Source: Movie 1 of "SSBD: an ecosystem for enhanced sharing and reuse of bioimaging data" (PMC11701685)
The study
The authors describe SSBD, a public repository and curated database for bioimaging data. It holds many time-series images together with biosystems dynamics data, meaning segmentation and tracking measurements extracted from images.

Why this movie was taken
It is a screen recording of a web viewer under development, which loads images (OME-Zarr format) and dynamics data (BD5 format). The sample is an embryo; the species is not stated for this movie, but the cell names are those of Caenorhabditis elegans. Genotype and treatment are not given. Right: greyscale transmitted-light image, apparently DIC, with no fluorescent marker. Left: line outlines under the heading "nucleus" on a black grid; a control panel lists cell names with their colours, which are display labels, not reporters. Below: a time slider, index 0 to 88, printed 40 s to 3560 s (about 40 s per index if evenly spaced). No scale bar. Playback speed and slider direction between the ends are not stated.

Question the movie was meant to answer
How do the embryo image and the extracted nuclear outlines each look over the recording, and how do the two panels relate in time?

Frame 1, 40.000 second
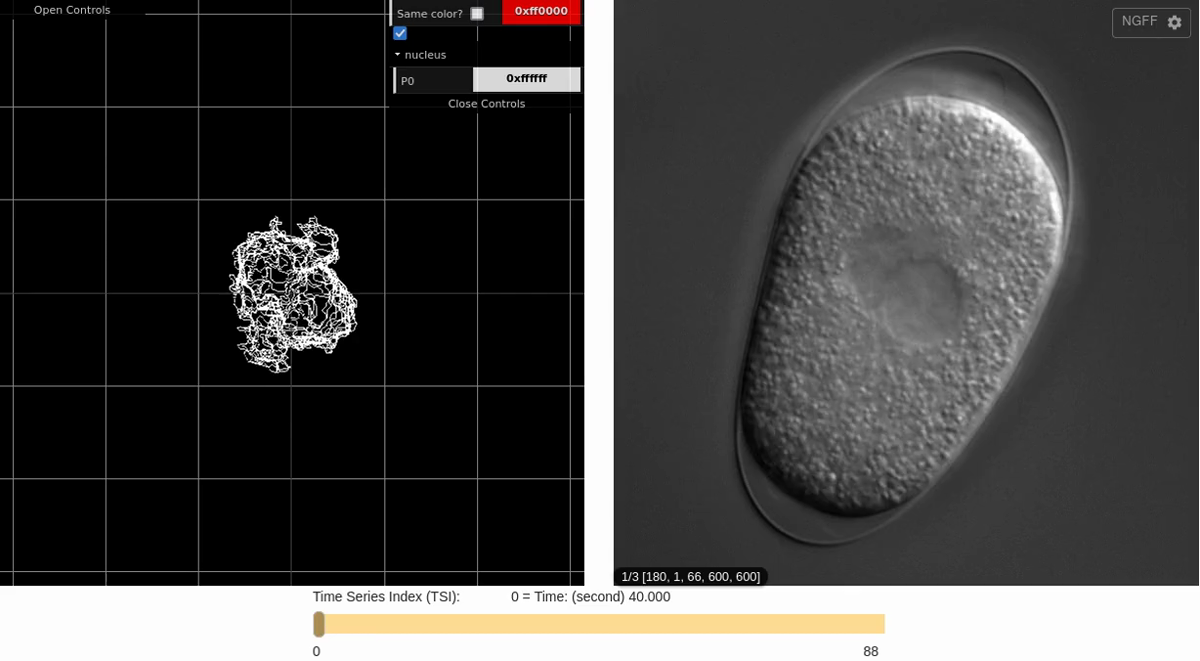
This is a one-cell embryo, the zygote P0, whose name and form fit *C. elegans*. It has not yet divided: a single cell with no cleavage furrow lies inside its eggshell, with fluid-filled space at both ends. Yolk granules and other organelles give the cytoplasm its rough DIC texture. Nuclei and the microtubule-rich areas around centrosomes exclude these granules and so look smooth.

In *C. elegans*, the egg and sperm pronuclei meet, move to the cell centre with their centrosomes, and enter mitosis together. PAR proteins polarise the zygote, and the spindle shifts toward the posterior, so division yields a larger AB and a smaller P1. AB normally divides before P1. The recording, nearly an hour long, should show how well nuclear outlines extracted from the images follow such divisions.

Here a smooth, round nuclear region lies near the cell centre, with a fainter clear area against one side. This is probably the pronuclei already together and centred, shortly before mitosis, although the second area could be centrosomal cytoplasm. The only listed object, P0, is a lobed stack of contours that appears to combine several focal planes. Its lobes may include a second pronucleus or granule-free cytoplasm, so they need not trace a nuclear envelope. This view alone does not identify the anterior end.

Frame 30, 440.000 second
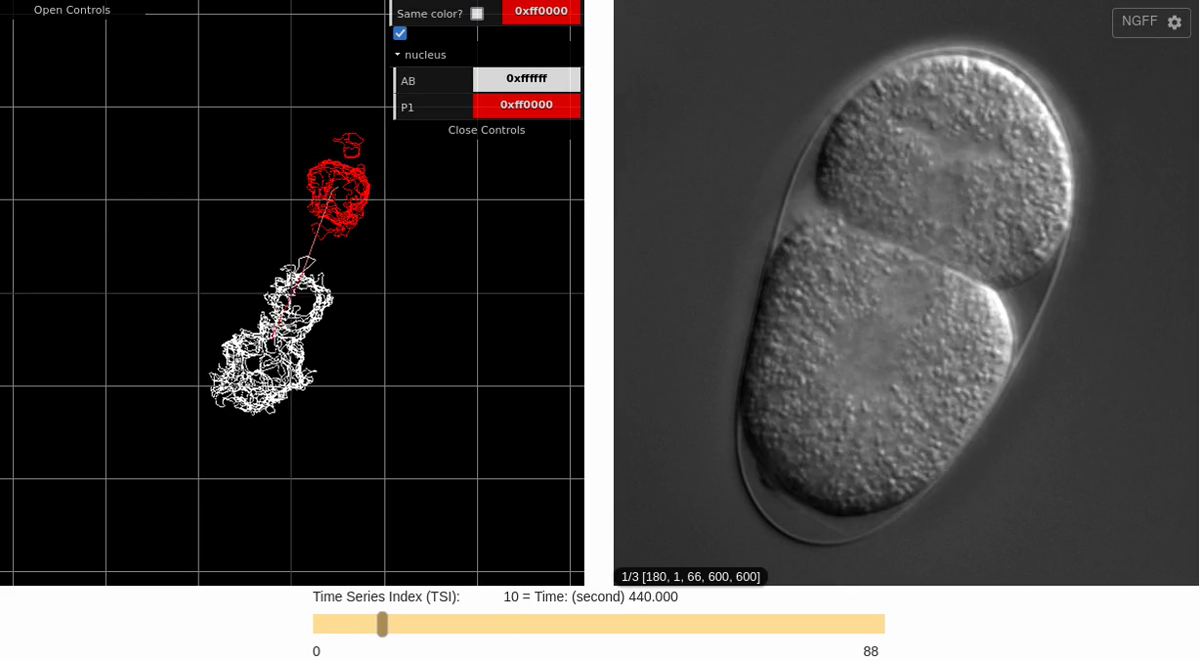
P0 has divided unequally into AB and P1, completing mitosis and cleavage in under seven minutes. The nuclear region has a sharp border at 40 s, a blurred one by 120 s, and is gone by 200 s, so the envelope probably breaks down around or before 120 s. That fits other wild-type zygotes, where about 244 s separate pronuclear breakdown from the first furrow [PMC11022077]. The P0 outlines then stretch along the embryo's long axis, doubling in length from 120 to 280 s as they become dumbbell-like. They are probably following the granule-free spindle and its poles, rather than an intact nucleus, as anaphase pulls the chromosomes apart.

Deep furrows indent both sides by 360 s, and a boundary spans the embryo by 440 s, when the labels change to AB and P1. The cleavage plane is off-centre, so the larger AB marks the anterior. In *C. elegans*, PAR-dependent cortical pulling, through GPR-1/2, LIN-5 and dynein, displaces the spindle posteriorly, and an actomyosin ring then constricts.

AB's two-lobed outline and P1's detached fragment probably include centrosomal cytoplasm beside the re-forming nuclei. The thin lines are not cellular structures: they run through P0's earlier positions and branch to AB and P1, so they record position and descent.

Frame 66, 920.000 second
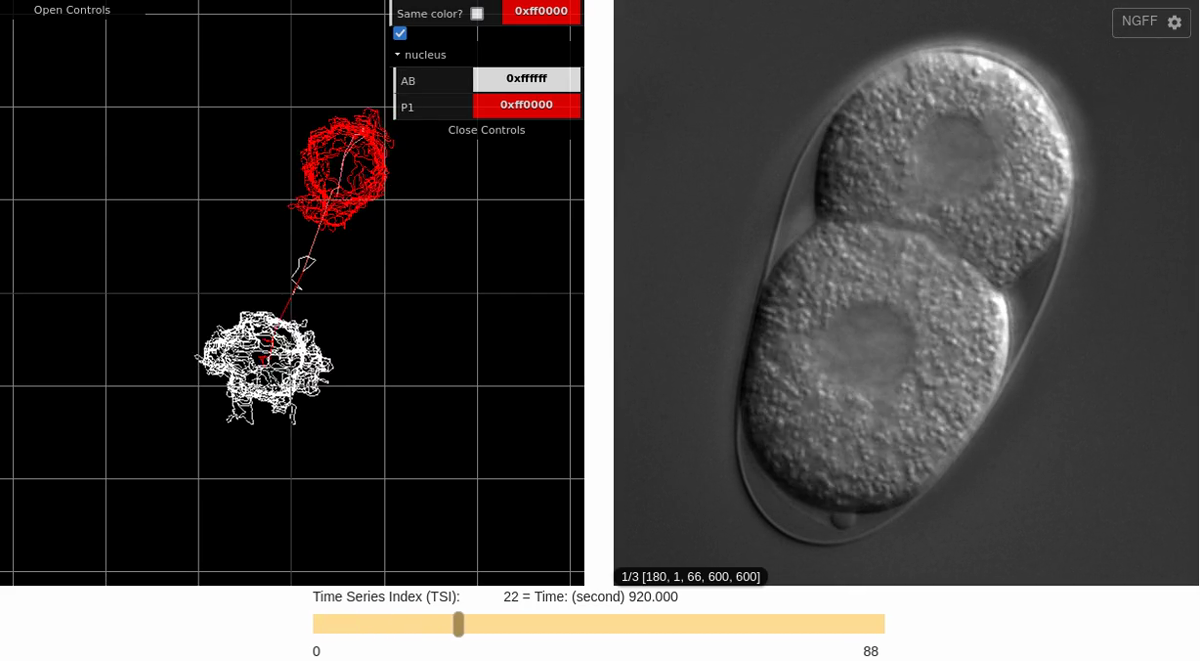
AB and P1 spend this interval rebuilding and enlarging their nuclei, and neither cell divides. At 600 s AB's nucleus lies near the P1 boundary with a separate smooth area anterior to it. By 680 s the two-lobed AB outline has become one body, and by 760 s the nucleus sits nearer the cell centre. This supports the earlier reading that one lobe was centrosomal cytoplasm. In *C. elegans*, microtubules and dynein couple nuclei to centrosomes, and nuclear import drives swelling.

The AB–P1 boundary is flat until about 760 s, but by 920 s AB bulges into P1. Rising cortical tension in AB probably causes this: in other *C. elegans* embryos the contact also curves toward P1, as cortical myosin rises in AB but hardly in P1, and is deepest about when AB's nuclear envelope breaks down [PMC3254656]. AB's outline now spreads sideways across the embryo, perhaps following centrosomal cytoplasm on opposite sides of the nucleus. P1's outline gains an AB-facing lobe, possibly centrosomal too, but rotation is not resolved. Both nuclei remain visible.

The small body beside AB's outer end is probably a polar body.

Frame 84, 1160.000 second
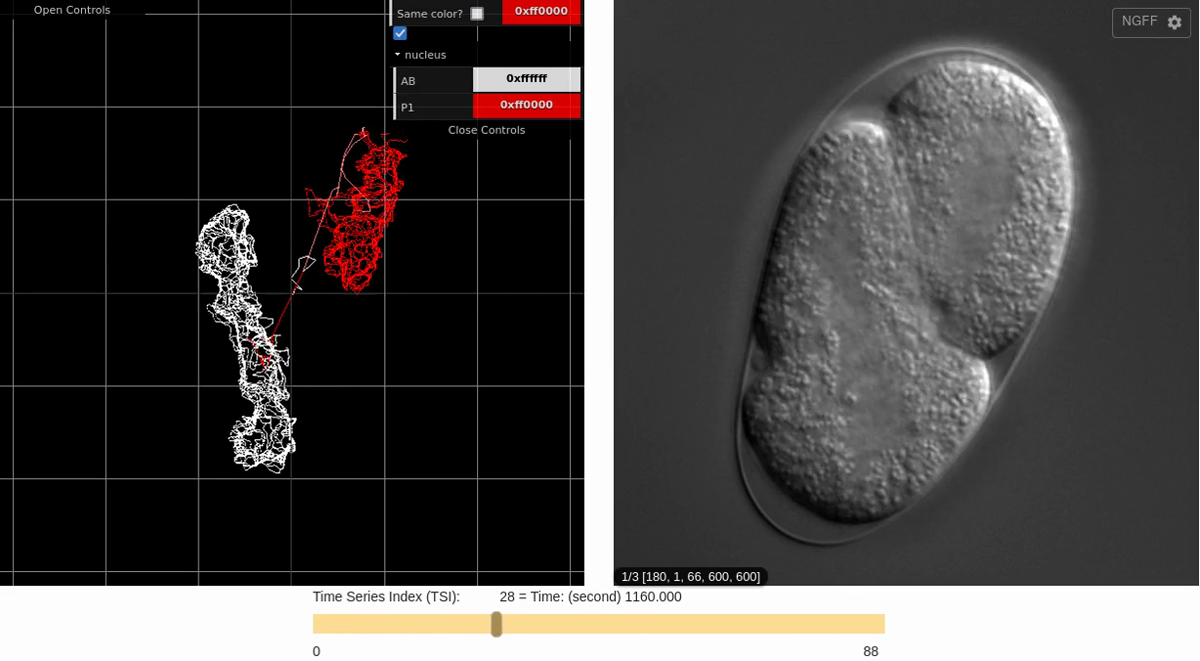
AB enters mitosis first and P1 follows, so the two cells are now dividing out of step. AB's nucleus loses its rounded border between 920 and 1000 s, leaving an irregular smooth patch; P1's nuclear region is still round at 1080 s and gone by 1160 s, consistent with sequential nuclear envelope breakdown. In other *C. elegans* embryos P1 divides about two minutes after AB; AB inherits more PLK-1, which promotes mitotic entry, while CHK-1 signalling further delays P1 [PMC7859328].

AB's outline starts across the embryo, then by 1080 s lengthens and tilts, and is dumbbell-like by 1160 s. It probably follows the anaphase spindle and its poles. AB stretches with it, sliding one end alongside P1 and pushing P1 aside; an indentation on AB's free side may be an early furrow, but AB is still labelled as one cell. The eggshell probably forces this skew, which in *C. elegans* makes the posterior-shifted daughter ABp and marks the dorsal side.

At 1080 s, P1's outline has lobes toward and away from AB, flanking its nucleus. This suggests its centrosomes lie along the anterior–posterior axis, as after the usual P1 rotation.

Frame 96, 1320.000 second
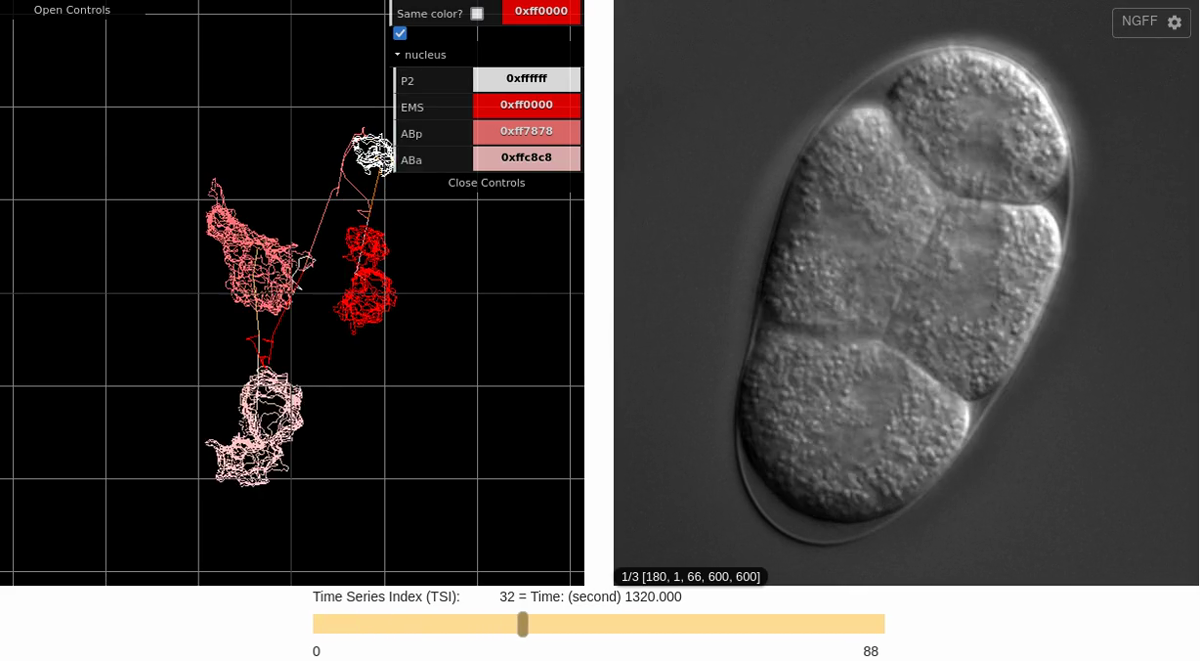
AB and P1 finish dividing in sequence, giving four cells: ABa, ABp, EMS and P2. AB's daughters are separated by a boundary at 1240 s. P1 is still elongated with no clear boundary then, although its outline is already split and labelled EMS and P2. Relabelling therefore probably follows separation of the spindle-pole or chromosome regions rather than completed cytokinesis. By 1320 s a boundary separates the smaller posterior P2 from EMS. This axial division supports the earlier P1 rotation reading.

The tilted AB division and confining eggshell leave a diamond arrangement: EMS touches all three other cells, while P2 touches ABp but not ABa in this plane. In *C. elegans*, P2 uses these contacts to send APX-1/Notch signals to ABp and MOM-2/Wnt signals to EMS. This view shows the contacts, not the signalling.

Two-lobed ABa and EMS outlines and ABp's tapered extension probably combine re-forming nuclei with centrosomal cytoplasm, as after the first division.

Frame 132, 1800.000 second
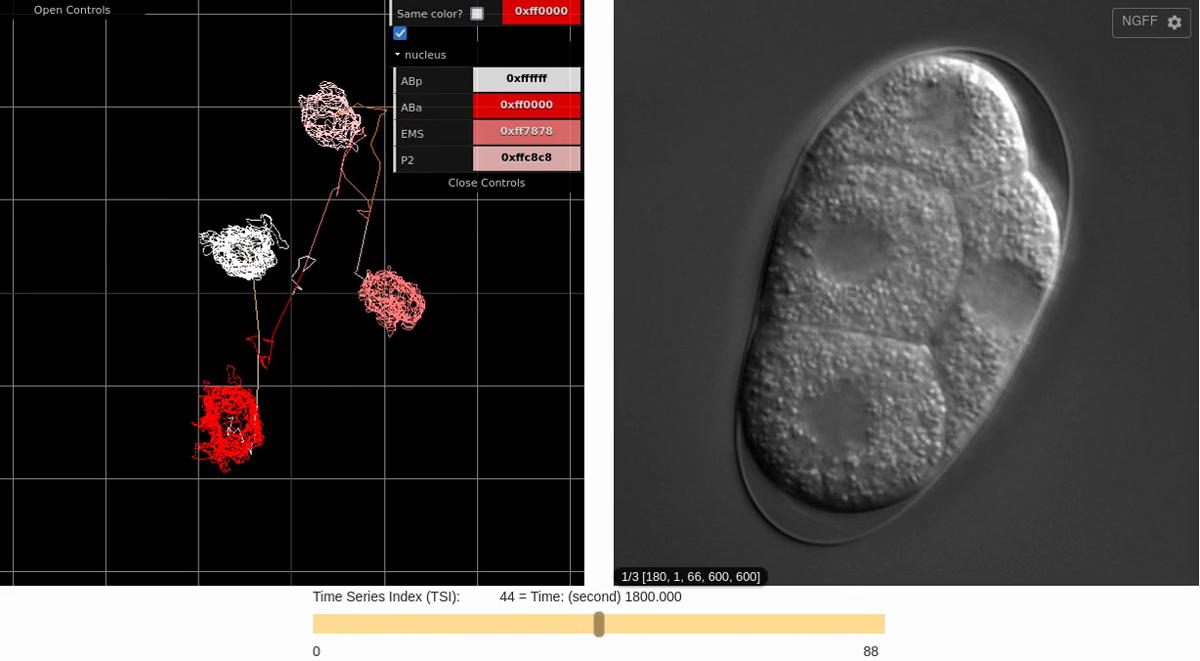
All four cells rebuild their nuclei and none divides, but late in the interval ABa and ABp appear to be entering mitosis. Between 1400 and 1560 s, lobed outlines, including EMS's, condense into single rounded bodies as ABa's and ABp's nuclei sharpen. This supports the earlier reading that the extra lobes were mostly centrosomal cytoplasm.

From about 1640 s, ABa and especially ABp round up and bulge into EMS, squeezing it into a crescent against the shell. ABp also withdraws from beside P2, which slides across the posterior end toward ABp's outer side, leaving a fluid gap beside P2 and EMS. Rising cortical actomyosin tension probably drives this within the confining shell; in other four-cell embryos ABa and ABp carry more cortical myosin than EMS and P2, and rising free-surface tension compacts ABa, ABp and EMS [PMC12236823].

By 1800 s, ABa's and ABp's smooth nuclear areas have each shrunk by about a fifth in this plane and ABa's edge is irregular, so envelope breakdown may be starting; ABp's nucleus is flattened but still smooth-edged. Their outlines are irregular with side projections, perhaps from separated centrosomes. EMS and P2 keep compact outlines, as expected if they lag; in *C. elegans*, the AB daughters divide first, nearly together.

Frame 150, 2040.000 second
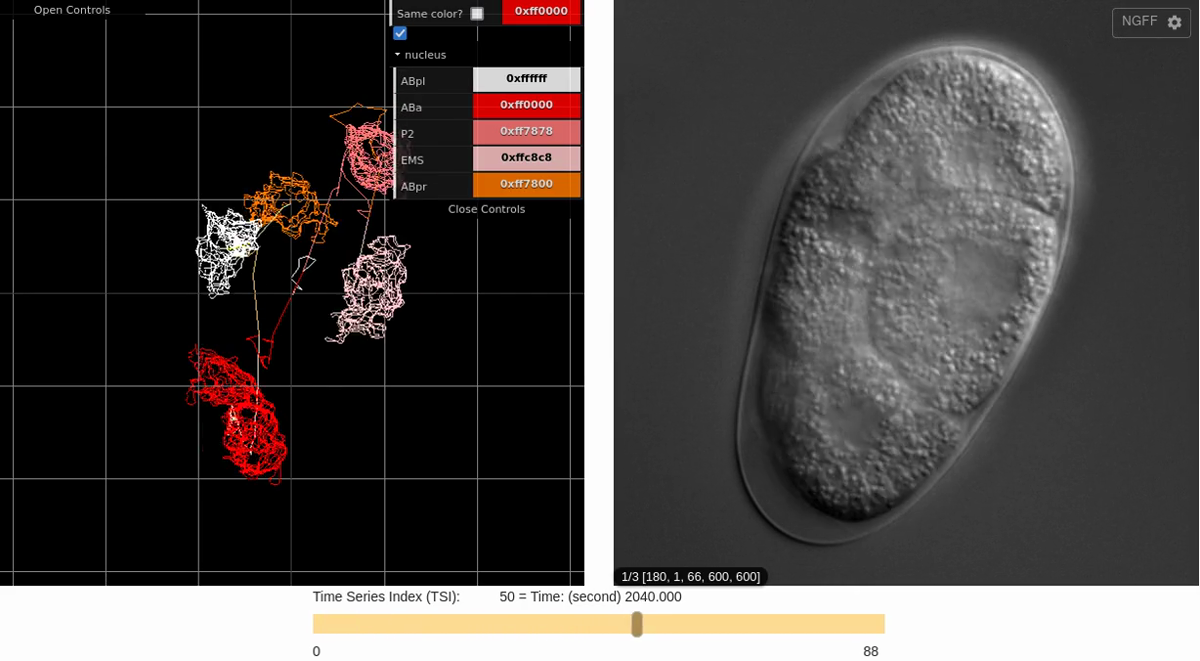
ABa and ABp enter mitosis nearly together, and ABp's chromosome or spindle-pole regions have separated by 1960 s, when its outline becomes ABpl and ABpr. At 1880 s their large nuclear regions have shrunk to small smooth patches, consistent with envelope breakdown, while EMS and P2 keep broad nuclei. No clear furrow is visible in this plane. In *C. elegans*, AB daughters divide mainly left–right, so these spindles probably point largely through the focal planes. ABpl's more anterior outline fits the known chiral skew, driven by cortical actomyosin flow. ABa stays one two-lobed object through 2040 s, probably in anaphase or later but not yet split by the annotation.

Once ABp stops holding its rounded shape, EMS expands from its crescent and bulges into the AB territory. P2 shifts back toward EMS's side, closing the earlier gap. By 2040 s EMS's outline extends anterior–posteriorly, perhaps reflecting centrosomes on the axis that P2's Wnt and MES-1/SRC-1 signals normally set; its smooth nuclear area persists, so mitosis is not certain.

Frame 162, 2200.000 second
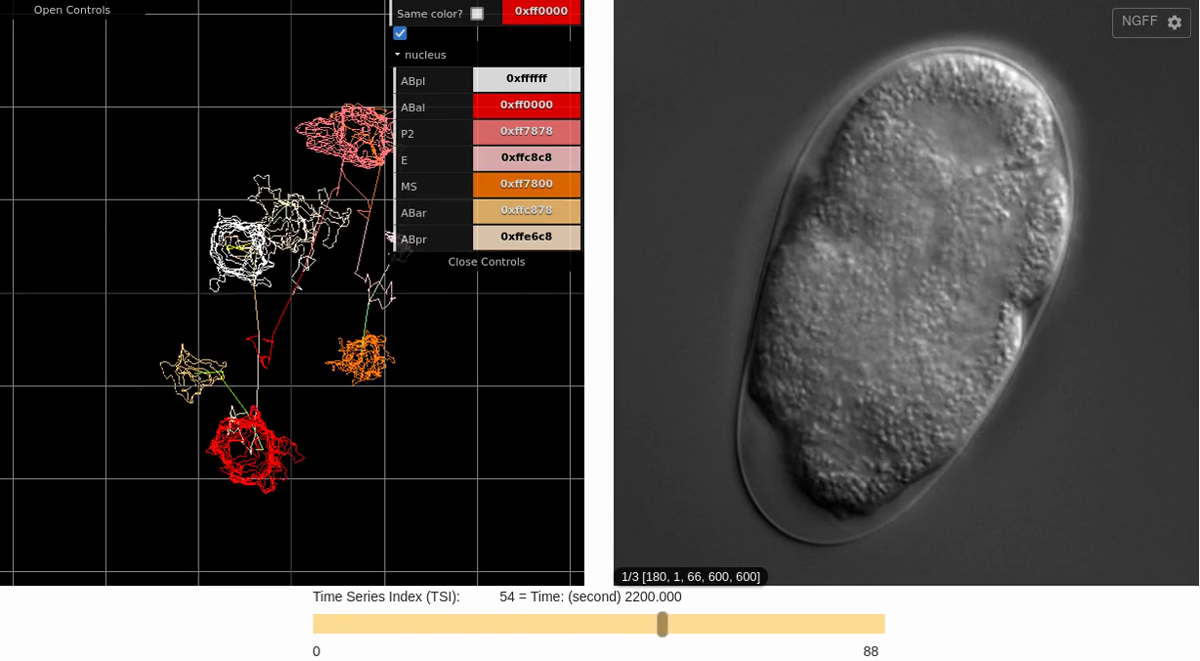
EMS divides along the anterior–posterior axis while P2 still waits, taking the embryo to seven named cells. By 2120 s EMS's smooth nuclear area has lost its broad, distinct form and its outline is a dumbbell, consistent with anaphase. By 2200 s MS lies anteriorly and E posteriorly, with a sharp notch in EMS's outer surface between them, probably the cleavage furrow. This supports the earlier centrosome-axis reading. In *C. elegans*, P2's Wnt and MES-1/SRC-1 signals orient this spindle, and Wnt signalling lowers POP-1 in E's nucleus so that E makes gut; only the division axis is visible here.

ABa's outline is split into ABal and ABar by 2120 s, and the two separate further by 2200 s. An indentation appears between their positions, and ABal takes the anterior tip, as the normal chiral skew predicts.

P2 keeps a large smooth nuclear area, but its outline gains a side lobe, perhaps centrosomal cytoplasm before mitosis.

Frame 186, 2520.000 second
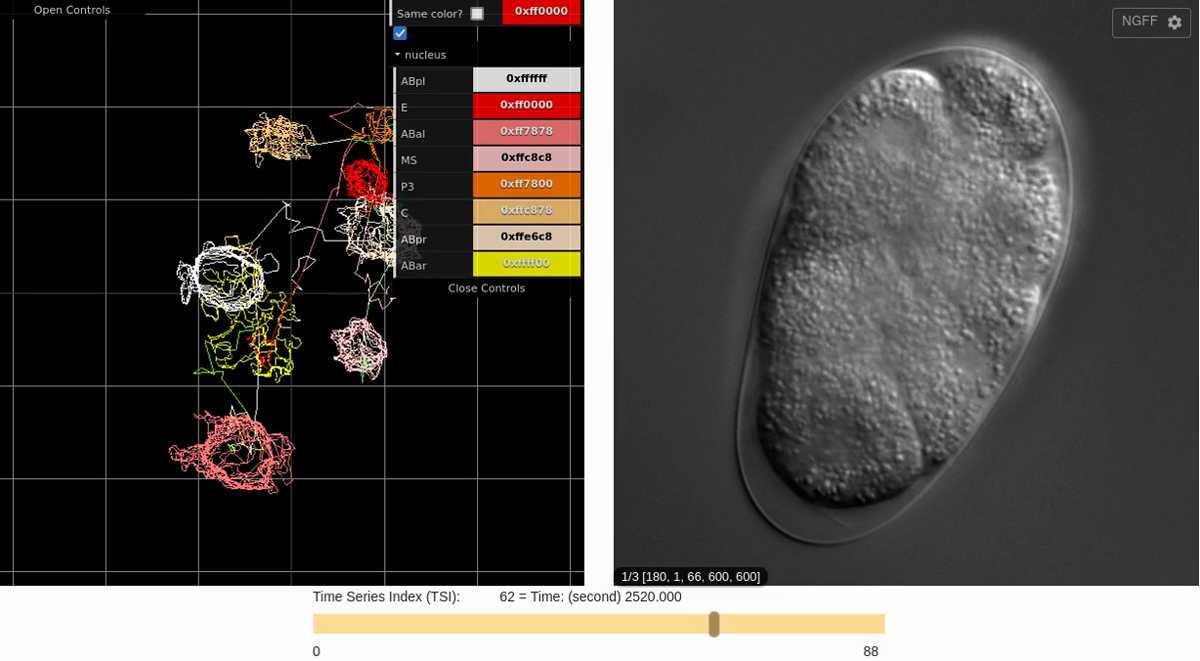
P2 now divides, last of its generation, bringing the embryo to eight cells. At 2280 s P2's outline stretches across the posterior end, consistent with a transverse spindle. By 2360 s it is split into C on the dorsal (ABp-derived) side and P3 on the ventral side, near E; a cell boundary is clear only by 2440 s. P3 looks smaller. In *C. elegans*, P2 reverses its polarity in response to endodermal-precursor contact, so the germline daughter, P3, stays beside E; the positions fit this, but no fate marker is visible.

MS and E rebuild their nuclei: MS's two lobes at 2280 s condense into a compact body, and the deep cleft beside MS becomes shallow as the daughters probably press together. ABpr's outline shifts mainly ventrally, from beside ABpl to next to E, while ABar's moves posteriorly and ventrally toward the embryo's middle, although their ragged contours make exact nuclear motion uncertain. By 2520 s ABal has a distinct curved border and side projections on its outline, perhaps centrosomes separating before the next mitosis.

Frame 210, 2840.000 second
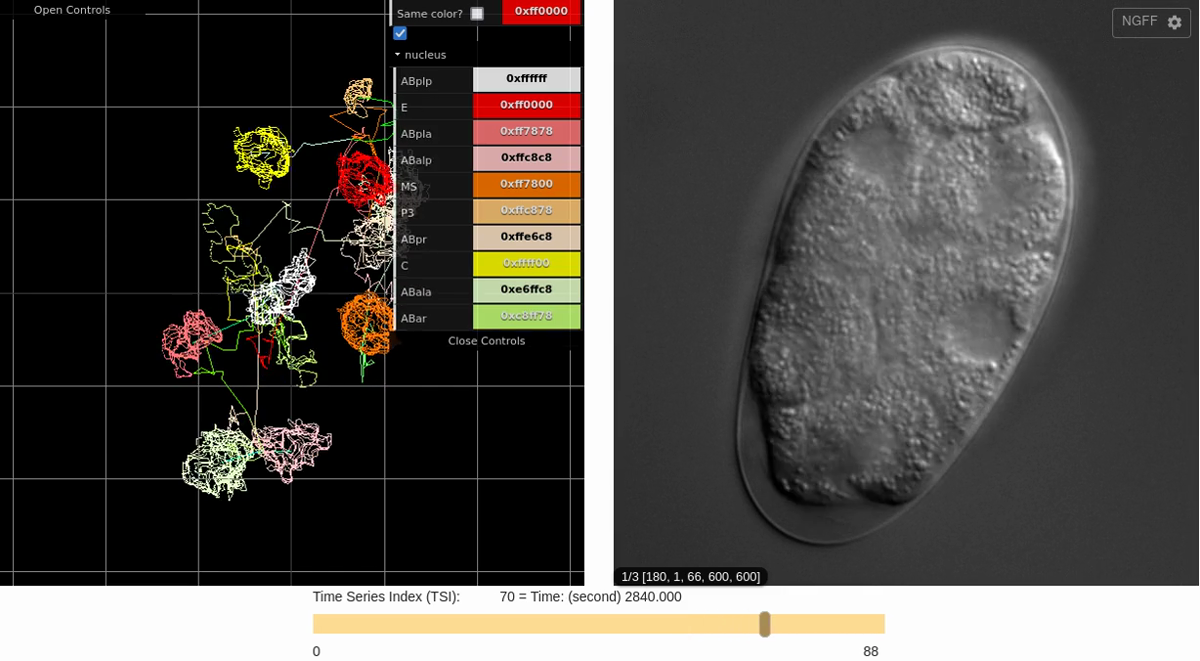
ABal and ABpl complete nuclear division almost together, taking the embryo from eight to ten named cells, while the EMS and P2 daughters stay in interphase. ABal's outline has lobes on either side of its nucleus at 2600 s, probably separating centrosomes. Both cells' outlines elongate by 2760 s, consistent with anaphase, and are split into ABala/ABalp and ABpla/ABplp by 2840 s. A notch then indents the anterior surface between ABala and ABalp, probably a cleavage furrow.

ABar's fragmented outline stretches across ABpl's division axis and ends as two widely separated groups, suggesting anaphase before relabelling. In *C. elegans*, Wnt signalling from C orients ABar's spindle roughly perpendicular to those of the other AB cells; the crossed axes fit, but this is a projection of ragged contours. ABpr's phase stays unclear.

MS, E and C keep rounded outlines, and MS's smooth nuclear area becomes large and distinct, consistent with post-mitotic nuclear growth. This lag fits the slower cycles of the EMS and P2 daughters.

